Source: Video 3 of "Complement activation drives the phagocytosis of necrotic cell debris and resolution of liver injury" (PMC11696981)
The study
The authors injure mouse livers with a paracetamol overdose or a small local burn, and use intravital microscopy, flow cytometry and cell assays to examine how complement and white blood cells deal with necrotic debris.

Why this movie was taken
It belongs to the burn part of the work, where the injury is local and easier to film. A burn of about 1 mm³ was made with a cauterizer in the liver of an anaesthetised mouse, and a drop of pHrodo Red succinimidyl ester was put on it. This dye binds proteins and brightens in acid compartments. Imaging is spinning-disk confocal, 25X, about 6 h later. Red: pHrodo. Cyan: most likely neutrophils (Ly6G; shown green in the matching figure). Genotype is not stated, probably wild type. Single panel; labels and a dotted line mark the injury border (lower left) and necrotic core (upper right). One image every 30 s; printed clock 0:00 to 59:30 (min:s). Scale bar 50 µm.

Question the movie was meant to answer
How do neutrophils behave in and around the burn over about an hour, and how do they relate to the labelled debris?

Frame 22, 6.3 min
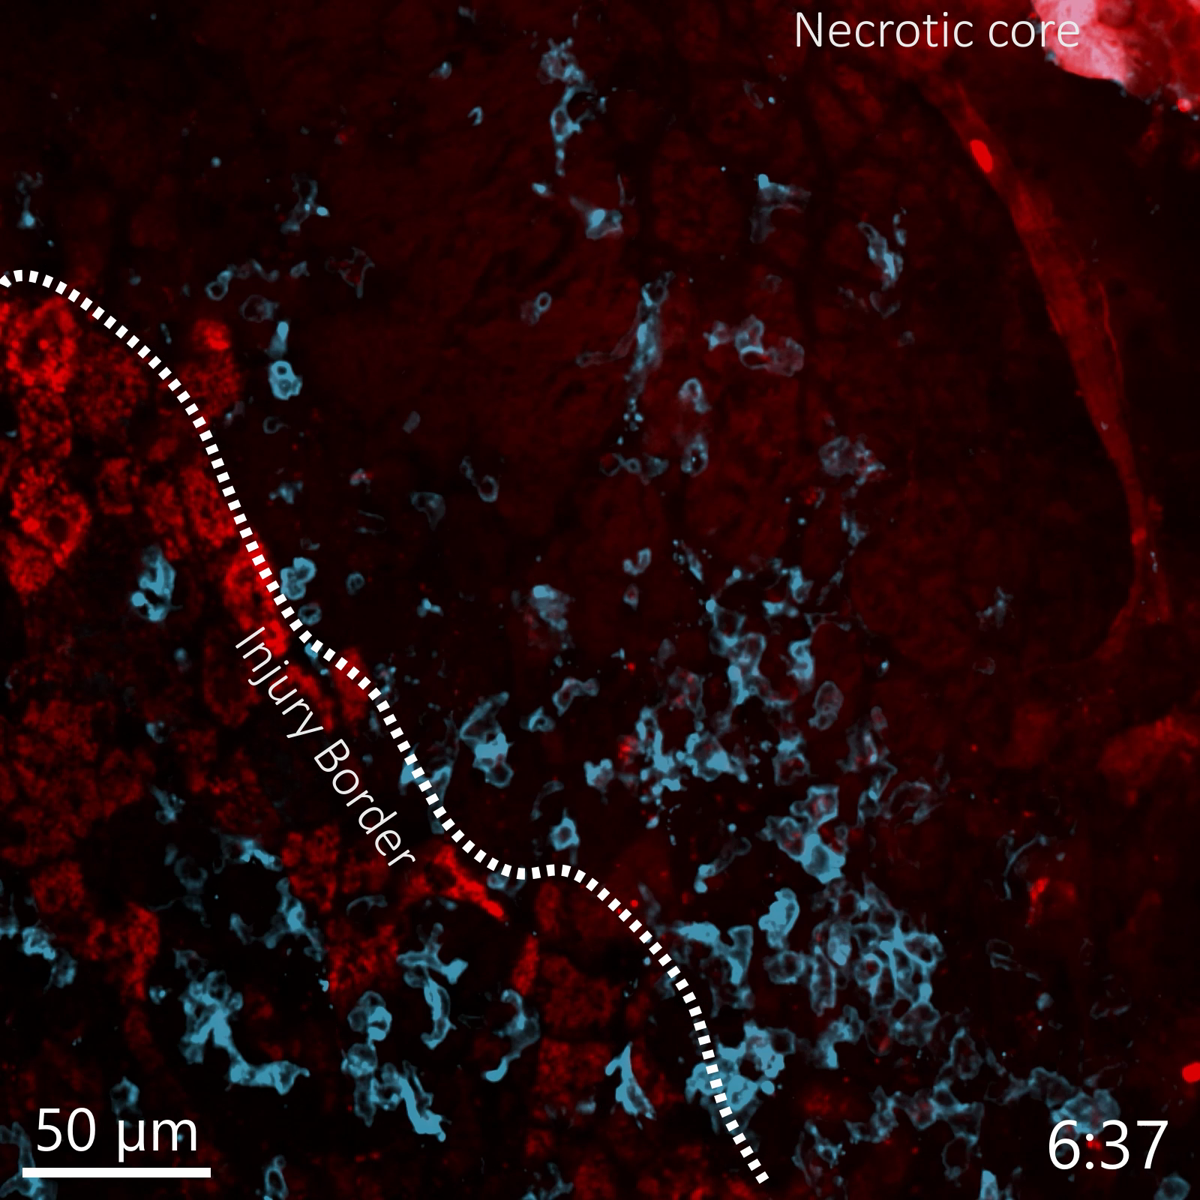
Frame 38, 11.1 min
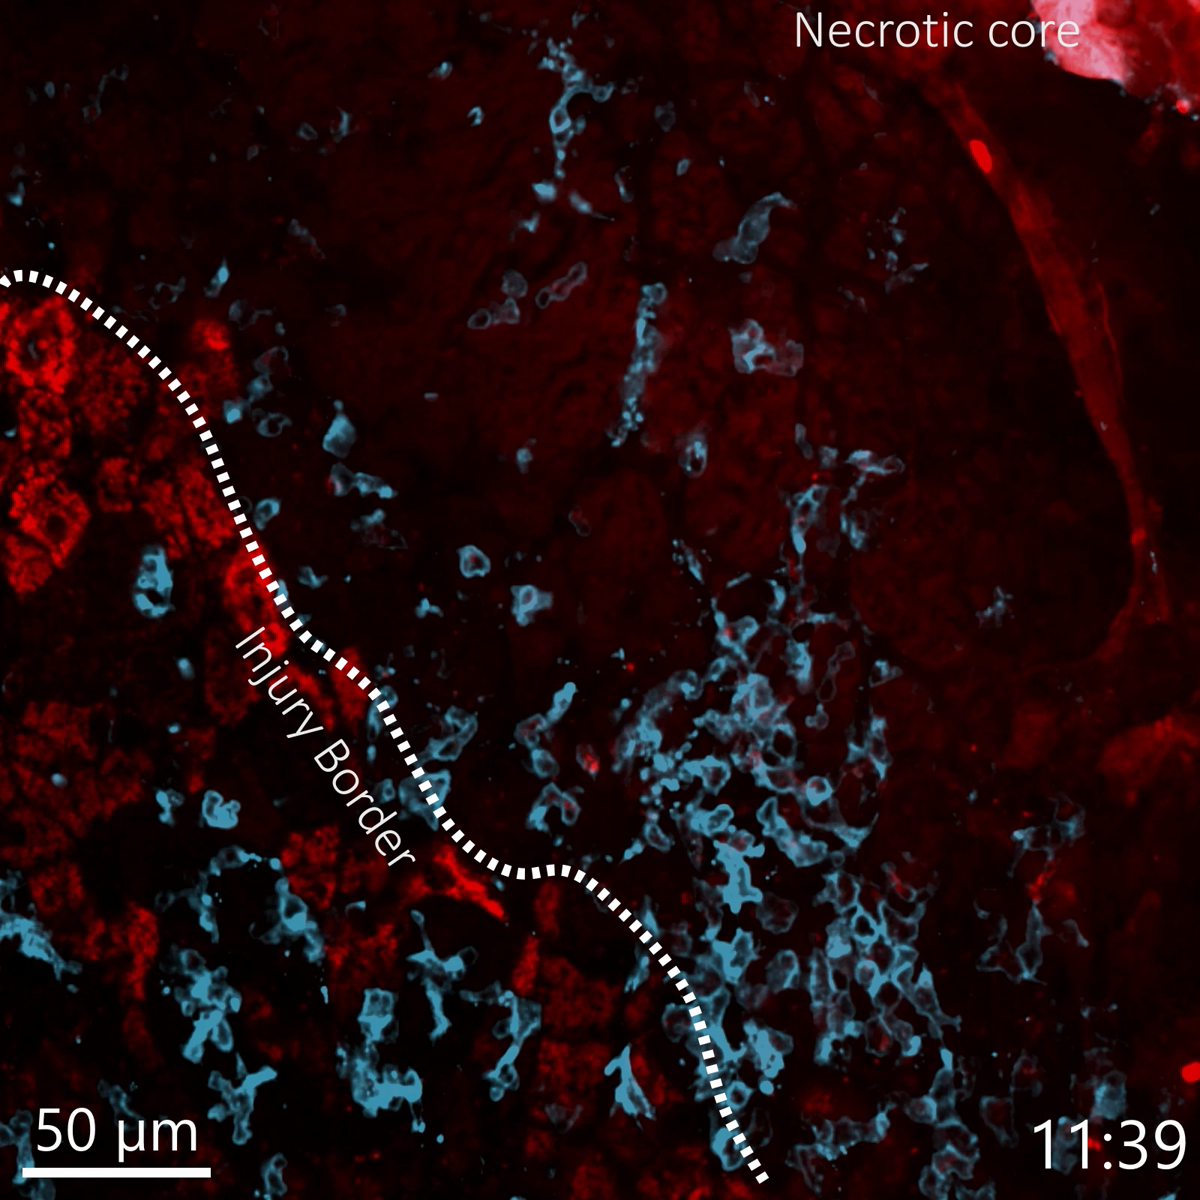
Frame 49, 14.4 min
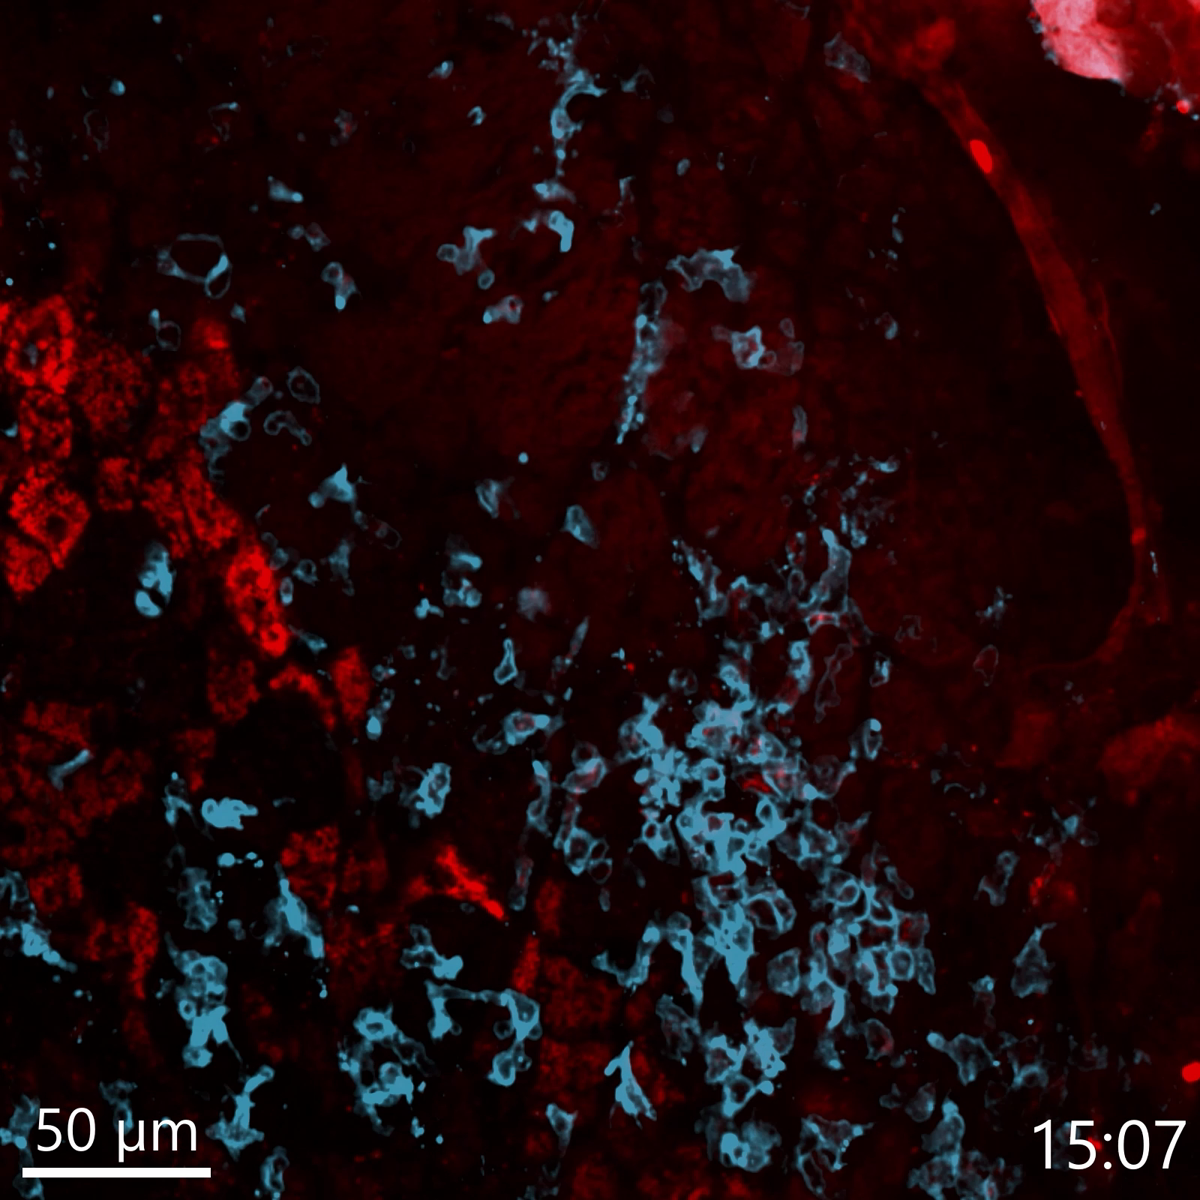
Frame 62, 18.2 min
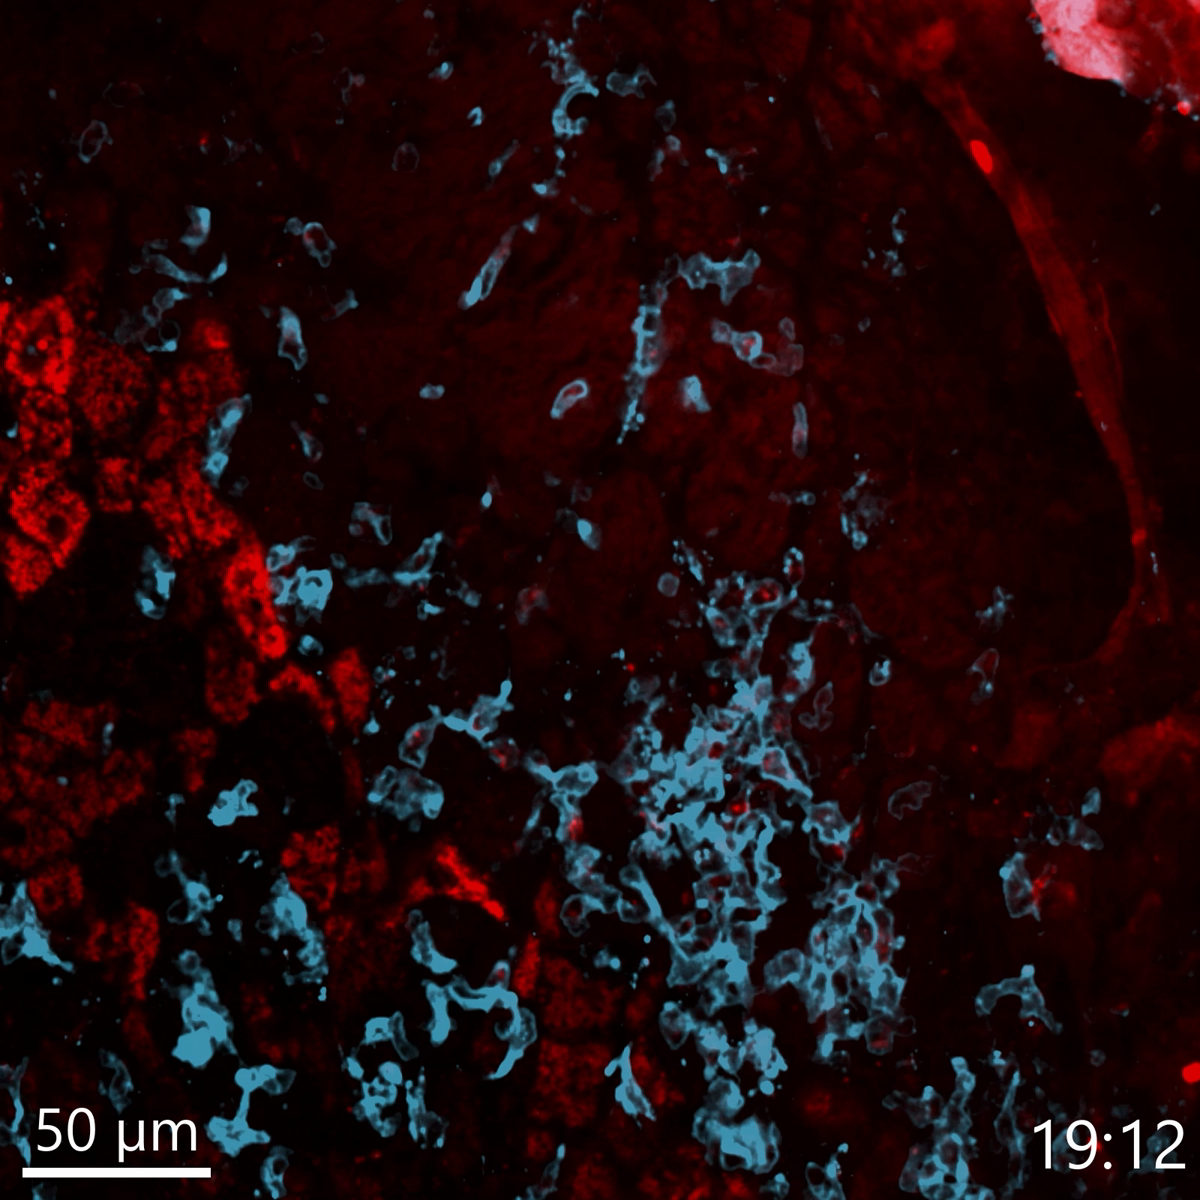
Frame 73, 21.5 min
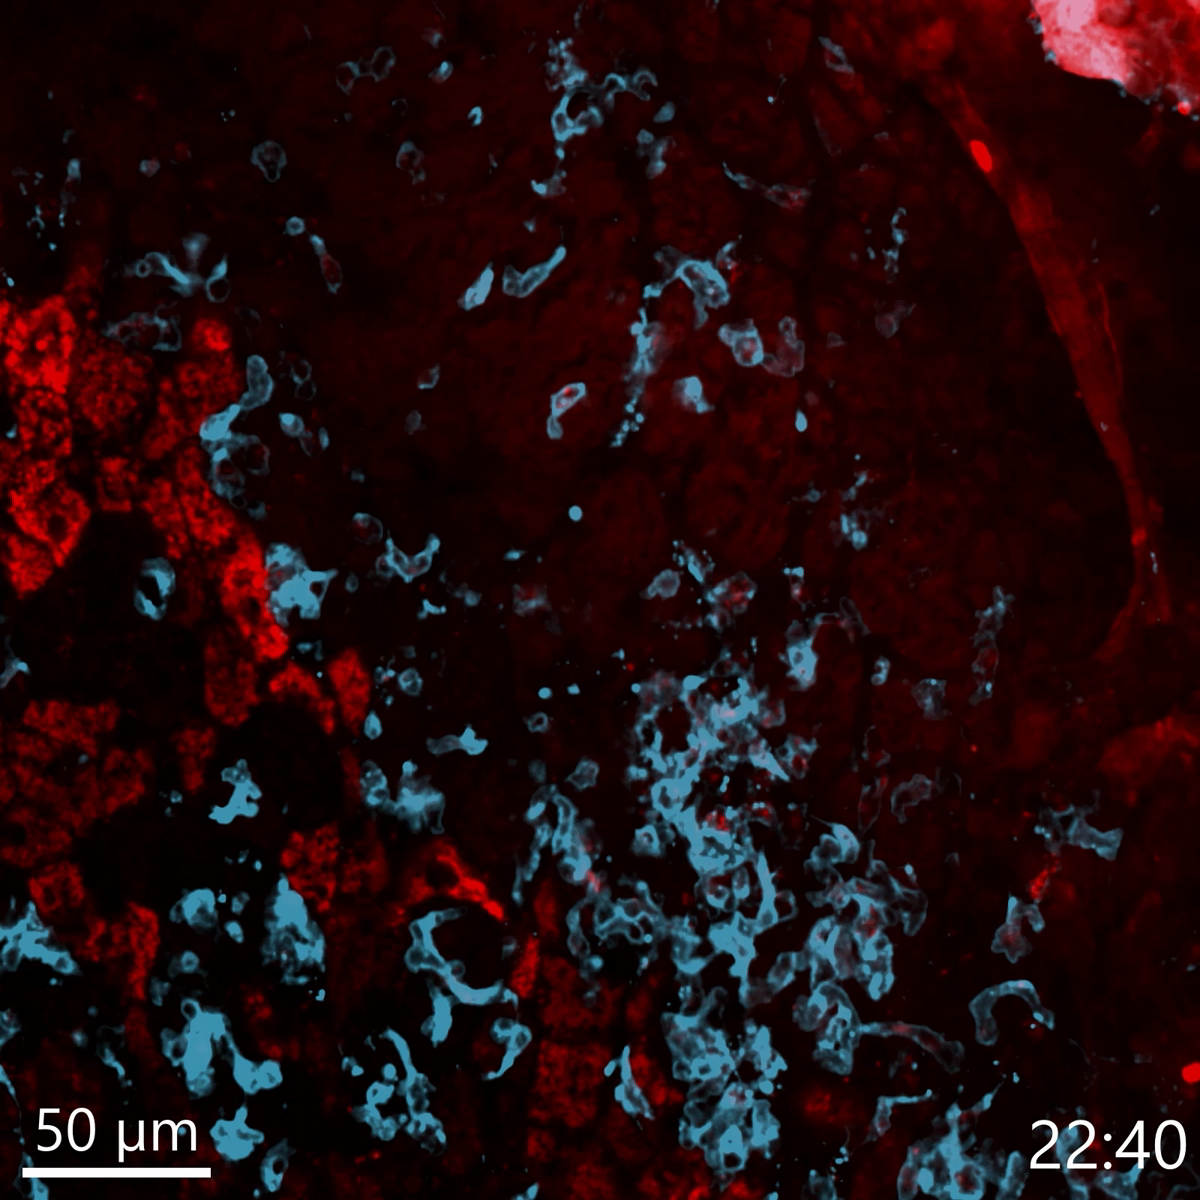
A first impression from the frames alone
Hepatocytes beyond the burn go dark one by one while neighbours stay acid-bright. Seen: several dimmer, granular areas lose signal between about 6 and 30 min without recovery. At least one goes granular, then diffuse, then dark, and adjacent bright cells hold. This gives single-cell, switch-like timing rather than uniform bleaching. Inference: lysosomes leak or lose acidity in hepatocytes outside the drawn burn about 6 h after injury, so the injury may still be expanding. Neutrophils fill much of this space mostly afterwards, which would make them followers of the damage.

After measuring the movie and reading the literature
Four cell-sized patches darken beside a burn
In one film of a mouse liver about six hours after a small burn, four cell-sized patches at the injury edge lost their acid-sensitive dye signal within the first half hour while nearby cells stayed bright; whether those cells died was not tested.

Along the edge of a six-hour-old liver burn stands a rim of cells bright with pHrodo, a dye that binds protein and shines in acid compartments. The paper labels such cells as debris in its still image, yet many are granular with dark nuclei, as living hepatocytes would be; that identity is inferred.

In this one movie four cell-sized patches go dark for good, with half-loss times of 6.0, 8.1, 9.3 and 24.8 min. About 18% of the bright area is lost by the middle of the film and 1.5% in the rest. Nearby cells hold or gain signal, and fine texture in five kept regions stays well correlated through the early losses. Bleaching or a general focus shift cannot explain this. A local movement out of the optical plane can still be argued for the three early losses, which overlap a small settling drift; some other areas brightened meanwhile.

Whether these cells died cannot be tested: the film has no marker of membrane integrity, viability or pH-independent dye, and no adjacent planes. Death is the best reading at about 50%. The proposed sequence of granular, diffuse, dark is clear in one patch of four and compatible with a second that neutrophils partly covered; two simply dim with their grain intact. Even in the clear case more than half of the signal was lost before the diffuse phase, and the brief rise comes just after the rendering changed. Loss of acidity without immediate death therefore stays a serious rival. The loss is gradual, 5-13 min in three patches, not a switch.

That the burn is still expanding is weak: three of four losses come soon after imaging starts and then losses almost cease, so re-exposure, anaesthesia or light may have finished off injured cells.

That neutrophils follow the damage is not established. They lay in or within 4 µm of all four patches beforehand, but also of five of eight regions that survived. One entered a patch while it was fading, one patch filled only much later, and one was never entered.

The other two movies show a different injury and dye, so repetition is untestable. The source passages read do not mention the event; the image of Figure S4A could not be opened. Delayed loss beside skin burns and lysosomal leakage in dying hepatocytes are known. What remains new is the live timing of four such losses at a liver burn edge in one film.

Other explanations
1. Vesicle pH rises (lysosomal or energy failure) in cells that survive or die later: 27%. For: B, C and the first half of D's loss keep their grain. Against: no recovery in 30-50 min. Untested.
2. Local z movement or displacement out of the optical section: 18%. For: settling drift overlaps A, B and C; a dark hole of nuclear size appears in a kept bright cell at (441,876); some areas brighten. Against: neighbouring kept cells hold texture; D is lost after lateral drift stopped. Adjacent planes are not available.
3. Neutrophils kill or empty the cells: 5%. Contact precedes or accompanies all 4 losses, but 5 of 8 kept regions had equally constant contact and C is never filled.
4. Global bleaching, display scaling or cyan masking as the sole cause: excluded by neighbours that hold or gain signal and by D's final loss with cyan off.
Separate question of trigger: re-exposure, anaesthesia or laser light may have precipitated the losses instead of the burn alone; early clustering (3 of 4) suits this, and no unburned control exists.

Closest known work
Nearest opened: PMC9634408, skin-burn review: necrosis progresses into an initially viable zone of stasis, especially 12-24 h. Same idea of delayed marginal loss. Left as new: live timing of 4 cell-sized losses at a liver burn edge, without proof of death.
PMC4910050 (opened): lysosome permeabilisation with LysoTracker loss in hepatocyte death; same candidate mechanism, chemical/oxidant injury, dye assays in cultured cells.
PMC6115735 (opened): intravital paracetamol liver, Sytox-positive hepatocytes and neutrophils in necrotic areas at fixed time points.
PMC7372224 (opened): zebrafish neutrophils cluster on contact with necrotic cells; not hepatocytes.
PMC8298444 (abstract only): electroporated mouse liver, delayed neutrophil recruitment.
PMC3230628 (abstract only): lysosomal membrane disruption in necrotic hepatocyte death.

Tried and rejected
Global bleaching, drift, cyan masking and general focus shift as sole causes. Neutrophil contact as a predictor of loss (4 of 4 lost, 5 of 8 kept). Uniform neutrophil influx after loss (C stays empty). Switch-like loss (fit widths 5-13 min for 3 of 4; D's fit failed). Whole cells switching on: only regions up to 127 µm² brightened. Literature searches for a live single-hepatocyte report at a burn edge found none. Not possible here: viability, membrane integrity, ratiometric pH, adjacent planes, neutrophil depletion, a second burn movie.

